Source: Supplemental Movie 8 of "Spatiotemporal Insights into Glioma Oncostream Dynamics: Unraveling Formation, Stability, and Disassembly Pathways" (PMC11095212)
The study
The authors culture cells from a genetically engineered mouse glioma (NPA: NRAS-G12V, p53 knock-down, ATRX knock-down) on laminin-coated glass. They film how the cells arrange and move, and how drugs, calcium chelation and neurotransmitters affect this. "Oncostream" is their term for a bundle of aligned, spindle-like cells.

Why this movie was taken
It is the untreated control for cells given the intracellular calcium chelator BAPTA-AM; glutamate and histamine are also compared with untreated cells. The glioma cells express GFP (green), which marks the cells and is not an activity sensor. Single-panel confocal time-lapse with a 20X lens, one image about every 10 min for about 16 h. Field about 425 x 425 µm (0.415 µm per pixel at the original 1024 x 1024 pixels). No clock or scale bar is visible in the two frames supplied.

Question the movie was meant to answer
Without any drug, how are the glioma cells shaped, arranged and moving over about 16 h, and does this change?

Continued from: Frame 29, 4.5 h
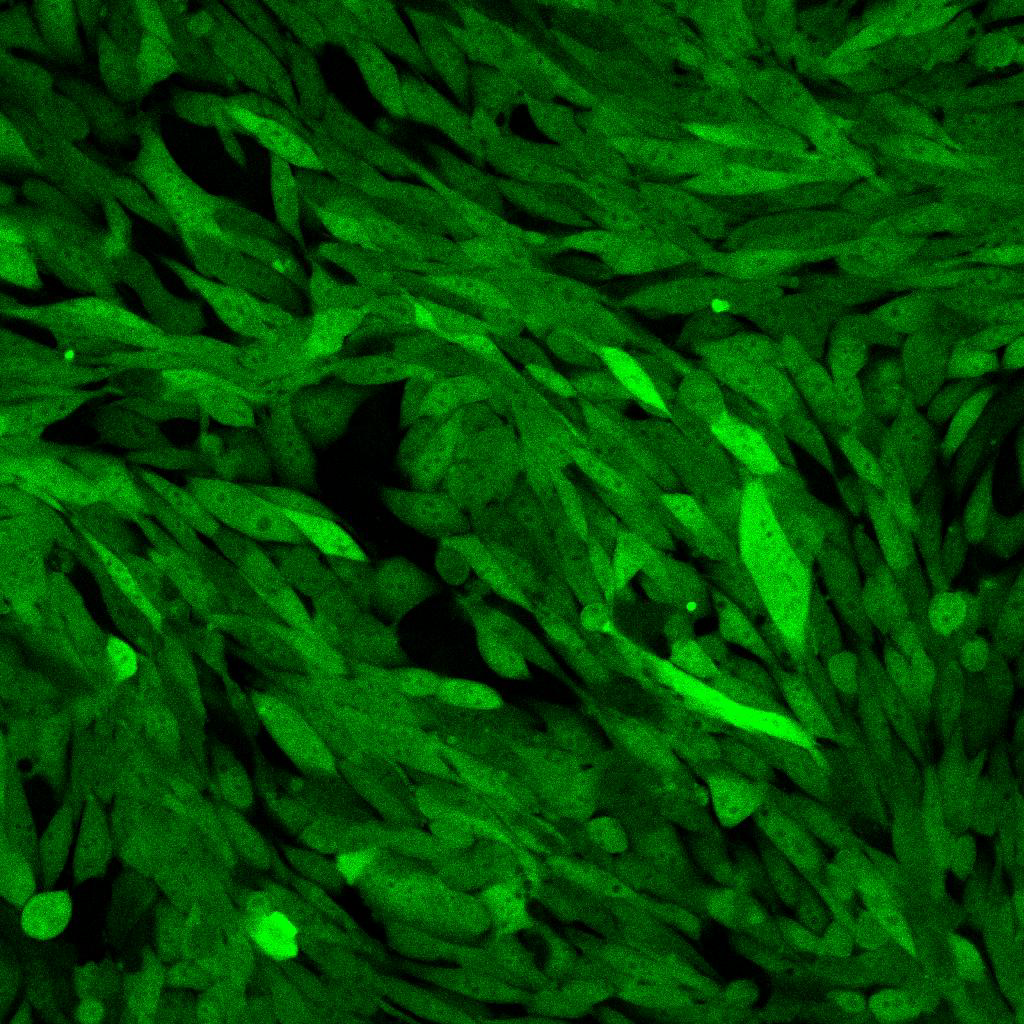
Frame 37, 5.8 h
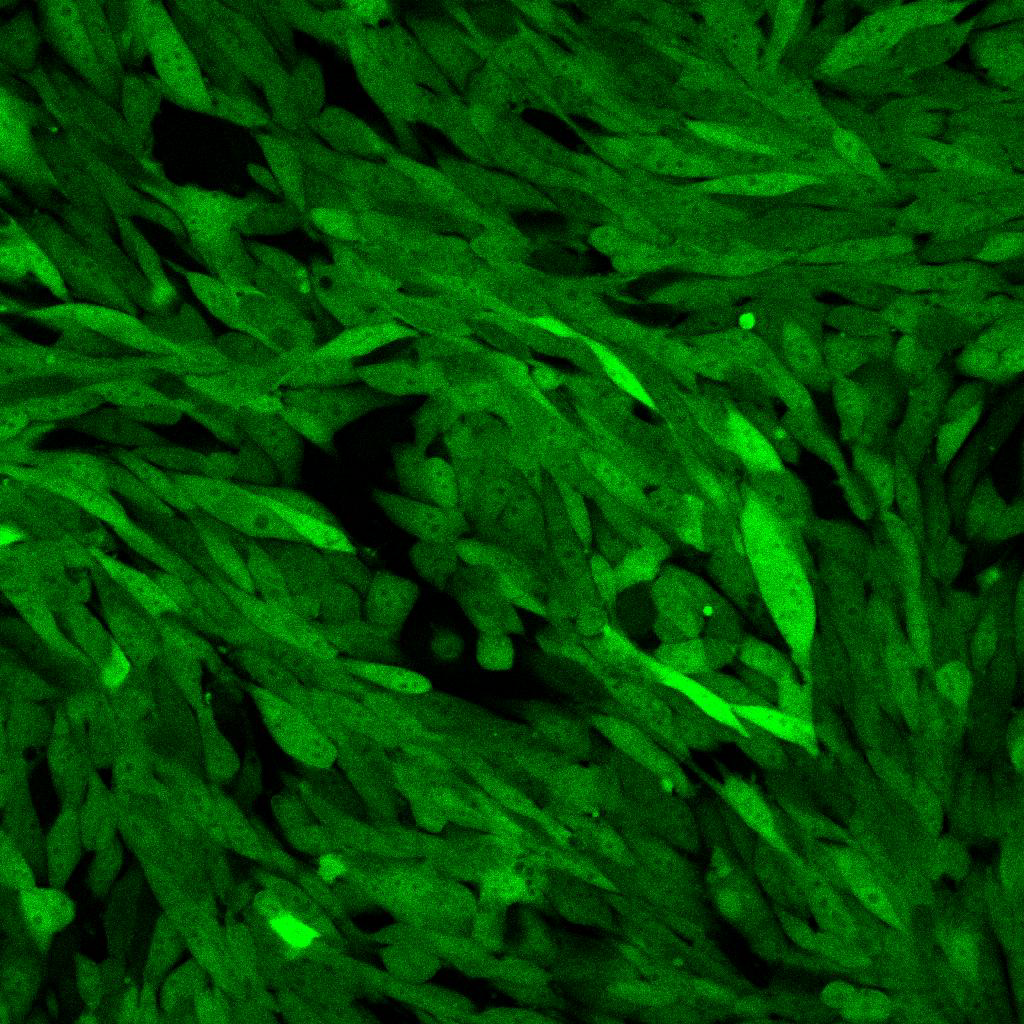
The roughly 100 µm bright strand resolves into two similarly bright, aligned cells. A notch appears near its middle about half an hour in; then two tapered ends slide apart, as cells that had overlapped crawl along their shared axis. Matching GFP levels would fit sisters from an earlier division, but I see neither mitotic rounding nor a clear furrow here, so two unrelated bright cells remain possible.

The lower-right wedge, previously round, tapers into a spindle along its neighbours' axis within about 50 minutes, completing recovery from its temporary detachment. The very bright lower-left cell loses its knobs and becomes compact and angular, so its blebbing has not led to visible fragmentation.

Cells close the small pocket beside the dim cell near the paired spindles, probably by spreading into it, while the central gaps persist. At their lower edge, a spindle slides about 25 µm along its bundle.

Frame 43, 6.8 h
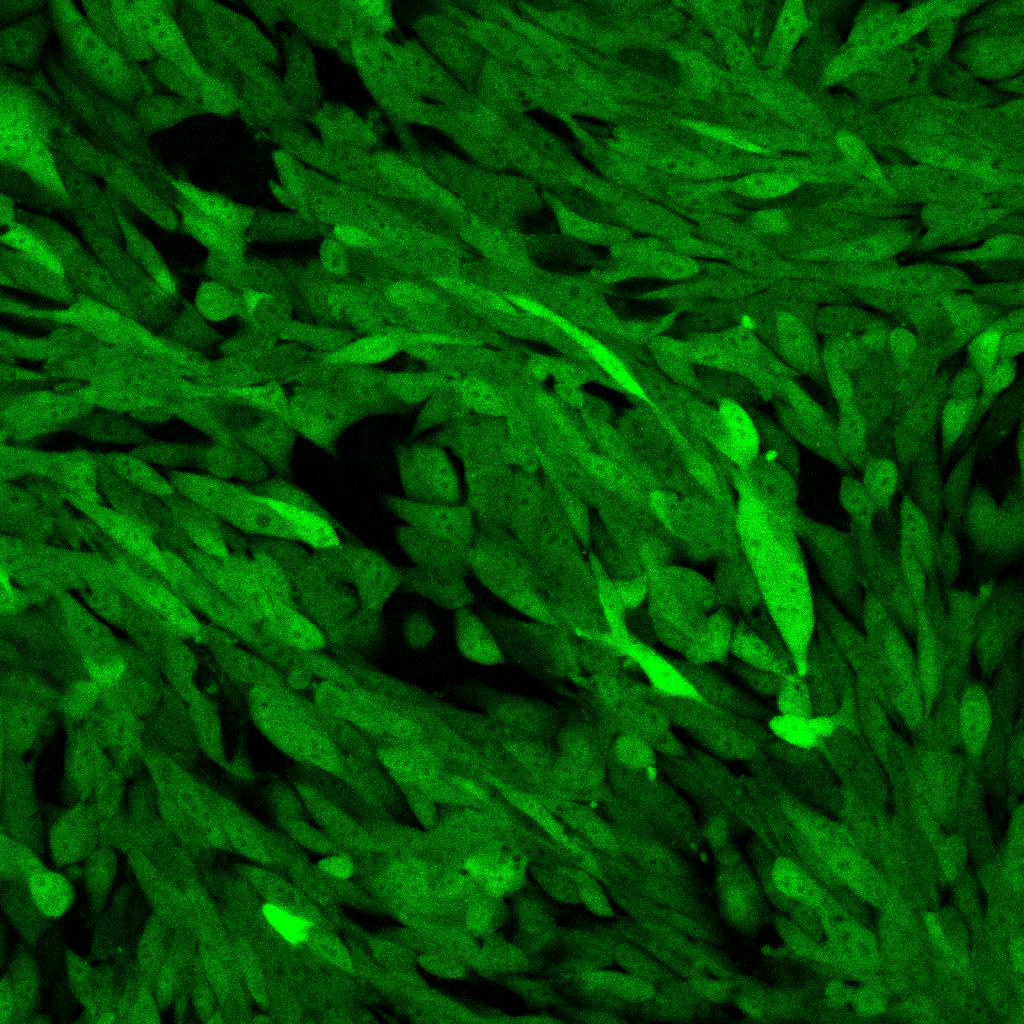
The two bright spindles part completely, showing that they are separate cells; their kinship is still unknown. They lose contact about half an hour in, and a gap of roughly 25 µm opens as one pulls back and the other shortens into a compact, lobed cell. The retreating cell keeps one pointed end but forks at the other, probably protruding in competing directions where neighbours constrain it less.

Beside that fork, the dim oval shrinks and vanishes between 6.1 and 6.3 h, leaving a narrow crescent that neighbours largely fill. A weakly fluorescent cell could have been squeezed out of the sheet, but a pocket closing across the focal plane would look the same.

Motility and shape remain loosely coupled: a lower-right spindle shortens to an oval yet travels about 35 µm in the hour, while another beneath the pair rounds up without visibly dividing. The surrounding bundles keep their axes, and the central gaps persist.

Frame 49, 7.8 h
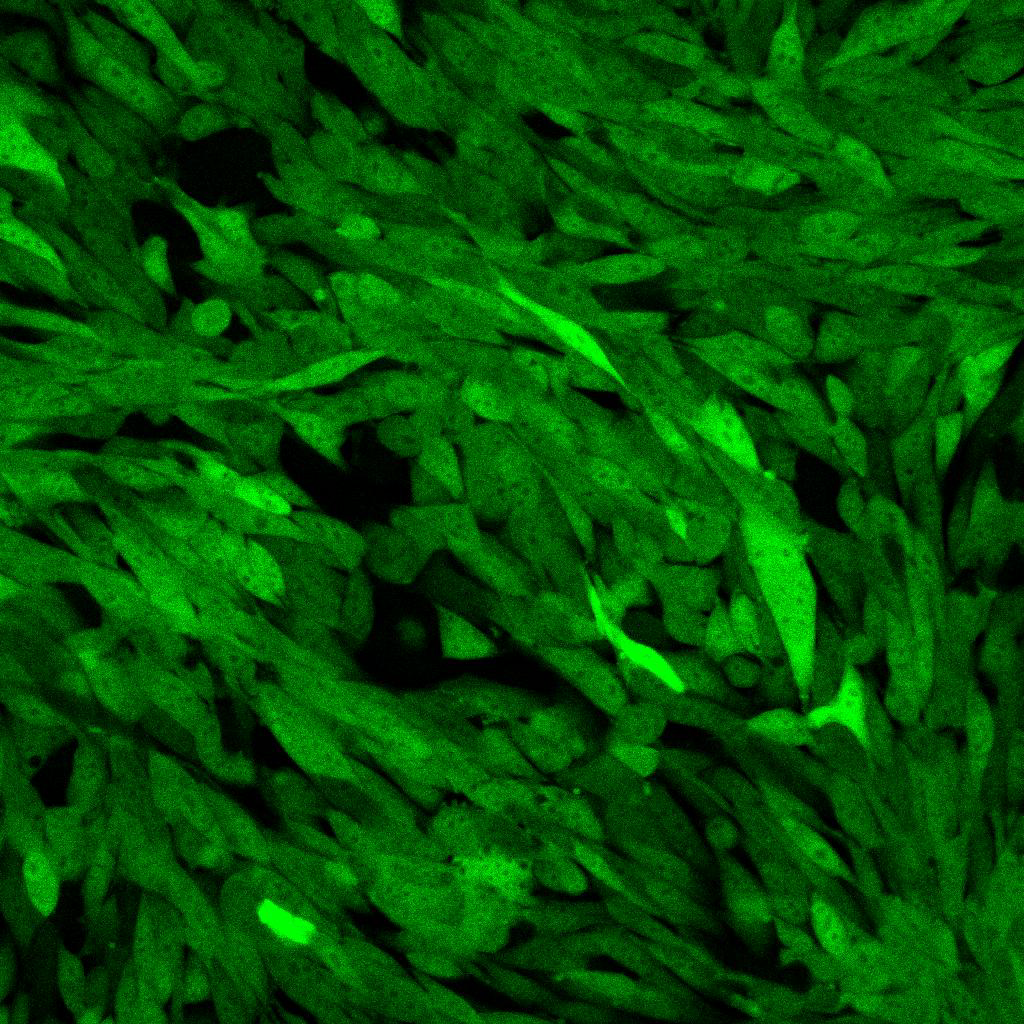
The lobed bright cell and several neighbours rebuild spread shapes, so repolarization again follows rounding while the bundles largely keep their axes. From about 7.1 h the lobed cell reaches outward, and by 7.8 h it has three pointed arms, probably new protrusions under tension between separate adhesions. The dimmer round cell beside it flattens, and the blunt cell above the large bright spindle tapers.

In the near-parallel upper-right rows, one bright spindle does the reverse: by 7.4–7.6 h it has plumped into an oval about 21 by 14 µm, and by 7.8 h it lengthens and an off-centre cleft appears. Rounding followed by constriction suggests cytokinesis, though blebbing could still look like this.

The lobed cell's former bright partner resolves its fork into one slim process. A dimmer patch remains where a branch lay, so part of the fork may have been an overlapping neighbour. Beside it, the crescent becomes a dark, weakly fluorescent disc again, so permanent extrusion looks less likely.

The round cell beneath blurs, then returns angular without a clear division. Cells bridge the space between the two central gaps, whereas an upper-left spindle shortens and its bordering gap widens: free space is being filled and opened simultaneously.

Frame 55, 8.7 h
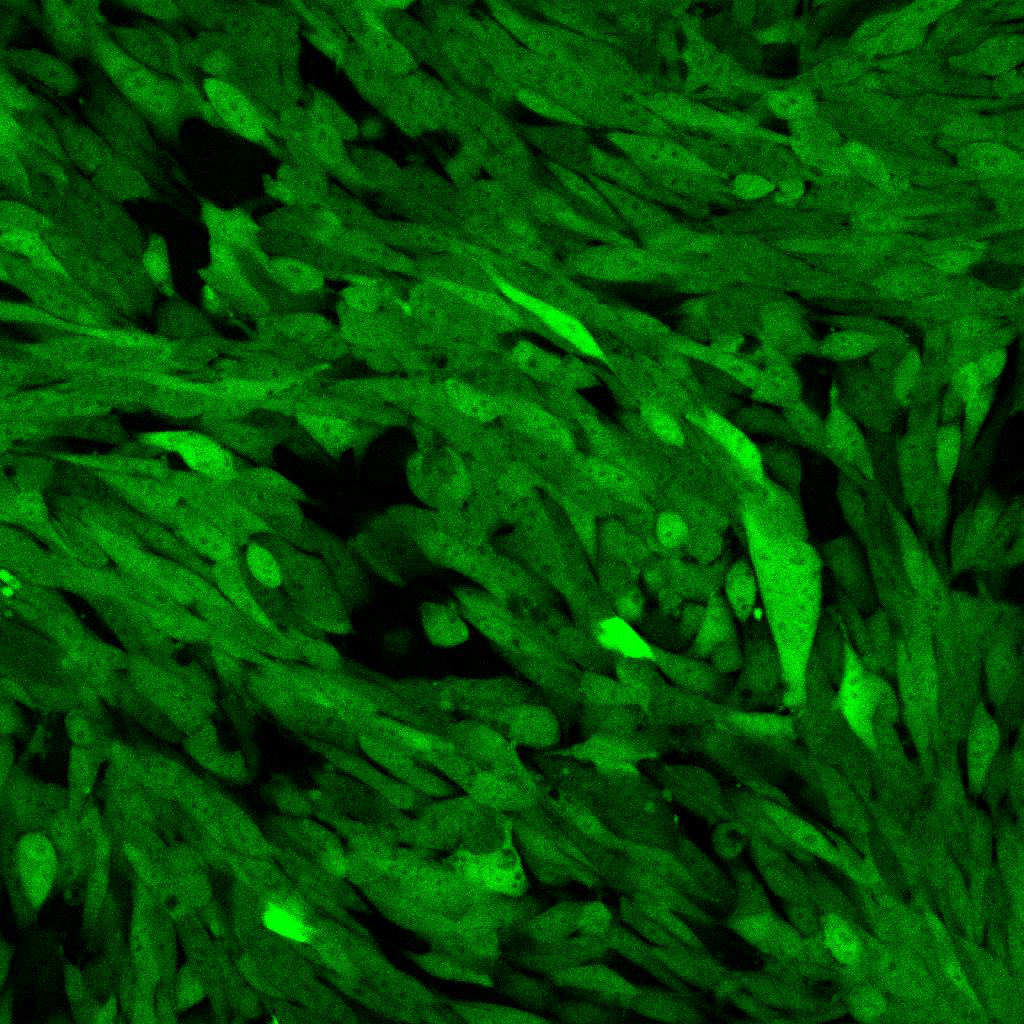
The glioma cells shorten, withdraw arms and slide while their bundles still keep their axes, and both division and death now show within the rows. The plump bright cell in the upper-right rows splits by 7.9 h; at 8.2 h two equally bright bodies, each about 12 µm across, sit roughly 29 µm apart along the row, so this is most likely a completed division. Afterwards one flattens and dims while the other stays compact.

In the lower-left bundle, a long spindle condenses within about ten minutes into a small, very bright lump at 8.4 h, and only a fragment remains at 8.6 h beside an open pocket. Such abrupt condensation fits apoptosis. Bright beads at the left edge suggest another dying cell, but its origin is unclear.

The brightest spindle draws in its slim process gradually, falling from roughly 60 to 30 µm, probably as end adhesions release and actomyosin contracts. Its former bright partner loses the sideways arm but keeps two points along its neighbours' axis, which crowding may favour.

Left of the central gaps, a bright cell travels along its bundle, while the bright wedge in the lower gap pulls away from its neighbours and becomes compact. A dim cell bridging the two gaps rounds up around 8.2–8.4 h, then spread cells span the strip again.

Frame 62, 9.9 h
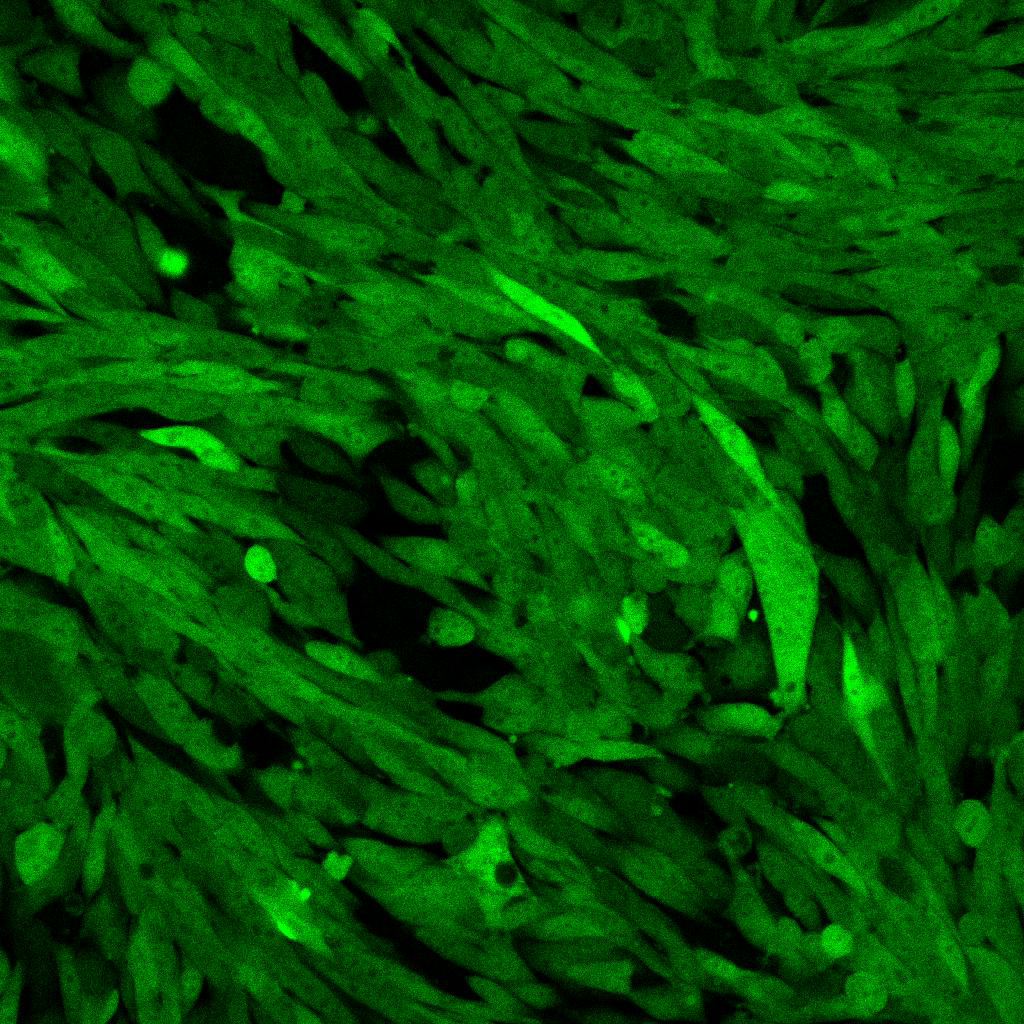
The bundles hold their axes, but the two most fluorescent cells lose their compact, bright bodies, so shortening and rounding do not always reverse. The brightest former spindle bends into a crescent around a dimmer neighbour by about 9.1 h, then dwindles to a small remnant beside a lumpy body. The very bright lower-left cell becomes a diffuse patch with bright bits nearby. Death with fragmentation or uptake by neighbours would fit; moving out of the focal plane could mimic it. The shortening I read as ordinary retraction may therefore have been an early step toward death. At the lower edge, a cluster of bright beads appears around 9.1 h and then dwindles, more plainly resembling apoptosis.

From about 9.4 h, dim cells occupy part of the upper central gap, and tapered cells point into it where a round cell sat. Free space probably permits protrusion there. A bright sphere appears in the upper-left gap and persists, probably weakly attached. At lower right, a round cell shows a faint internal bar, possibly GFP-excluding metaphase chromosomes, though no division is visible.

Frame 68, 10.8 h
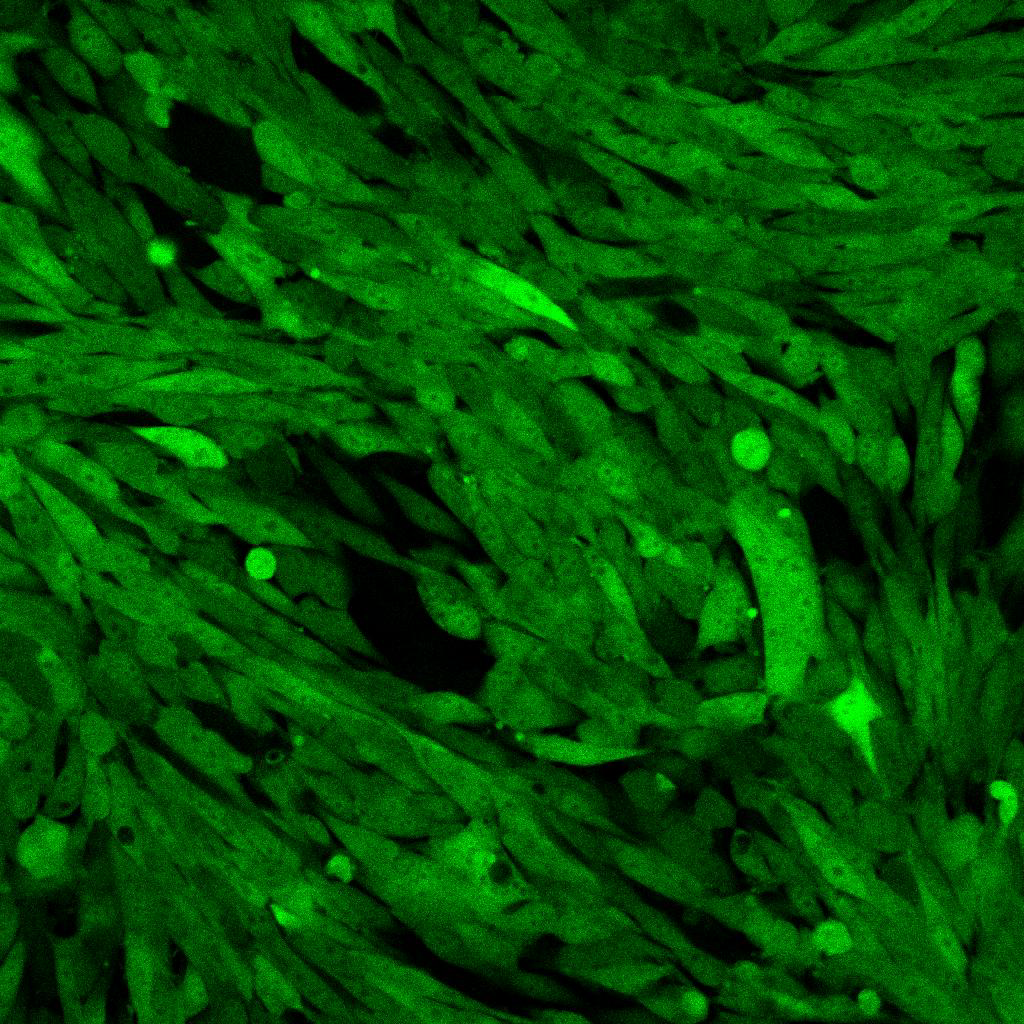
The bundles keep their axes while single cells switch quickly between attached and detached states. The bright spindle above the large bright cell tapers steadily until about 10.5 h, then becomes a smooth sphere roughly 16 µm across within about ten minutes, leaving a small bright bead near its former lower end. Such abrupt rounding fits adhesion release with cortical contraction; mitotic entry, detachment or early death are all possible, and no chromosomes or furrow are visible.

Rebuilding is slower. The lumpy body beside the dim disc tapers and lengthens into a spindle about 60 µm long over roughly 40 minutes, so that cell survives although the bright remnant beside it vanishes. A blurred glow nearby suggests that some bright material lies out of focus. The oval cell in the lower gap also elongates and tapers, probably regripping laminin.

At the upper gap's edge, beads cluster at 10.2 h and then dwindle, as in apoptosis. A lower-right bright spindle becomes star-shaped, probably pulling on several adhesions at once. The cell with the internal bar leaves no identifiable daughter pair, so metaphase remains unproven.

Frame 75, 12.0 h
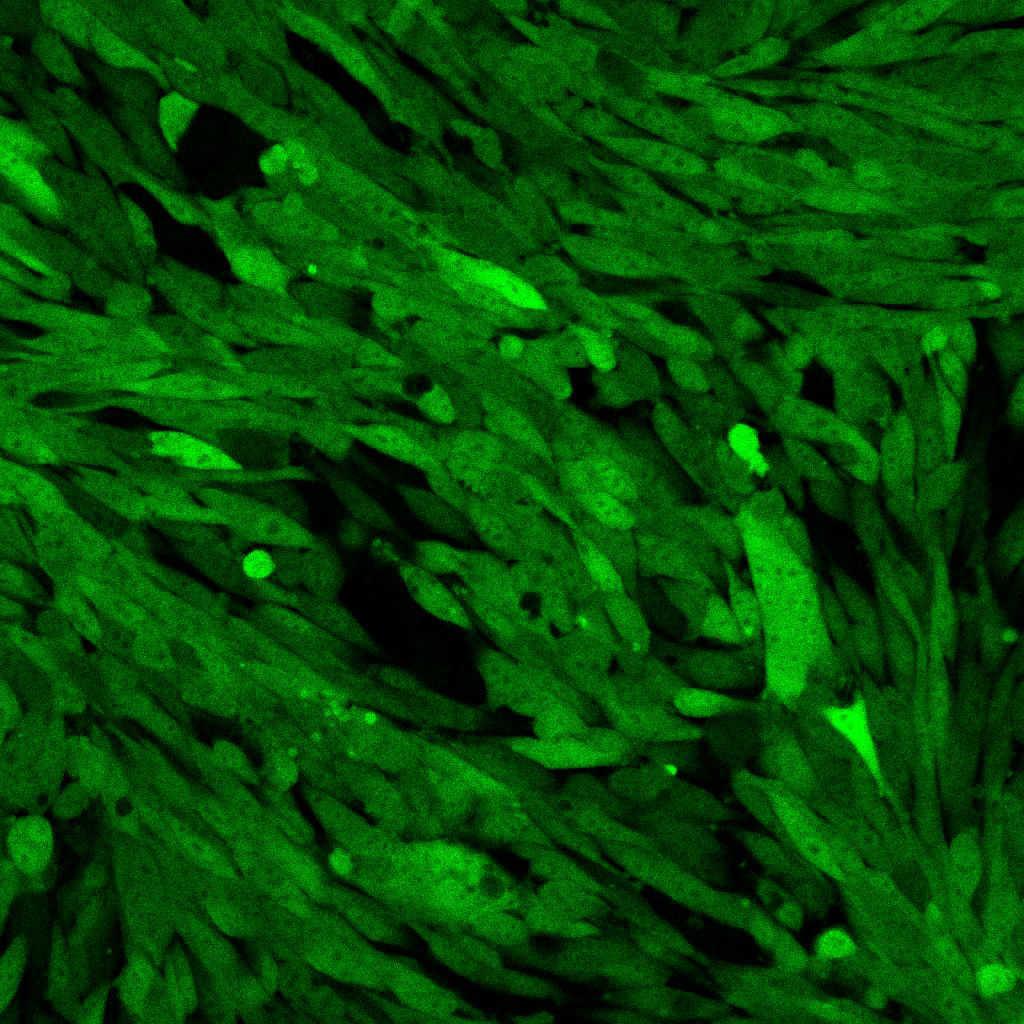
The bright sphere above the large bright cell sheds material while the surrounding bundles keep their axes, so its detached state is not simply quiet rounding. It stays round until about 11.3 h, notches at 11.6 h, condenses from roughly 16 to 12 µm with small fragments trailing below it at 11.8 h, then lies as an oval with a knob at 12.0 h. Actomyosin contraction is probably squeezing off blebs or a small cell body; early apoptosis, a very unequal division or reversible blebbing would all fit. A similar sphere left of the central gap stays round, so rounding alone does not predict fate.

The star-shaped lower-right cell loses its side arms and becomes a wedge with one long tail, probably as its lateral adhesions release. At the right edge, a lobed bright cell appears to round up yet travel about 70 µm along the bundle within some 45–50 minutes, unusually fast, so it may be loosely attached and gliding over its neighbours.

The upper-left gap's sphere vanishes by 11.3 h, probably by detaching. A bead cluster appears suddenly at 11.5 h in the oblique bundle and dwindles; it could be a fragmenting cell or settled remains.

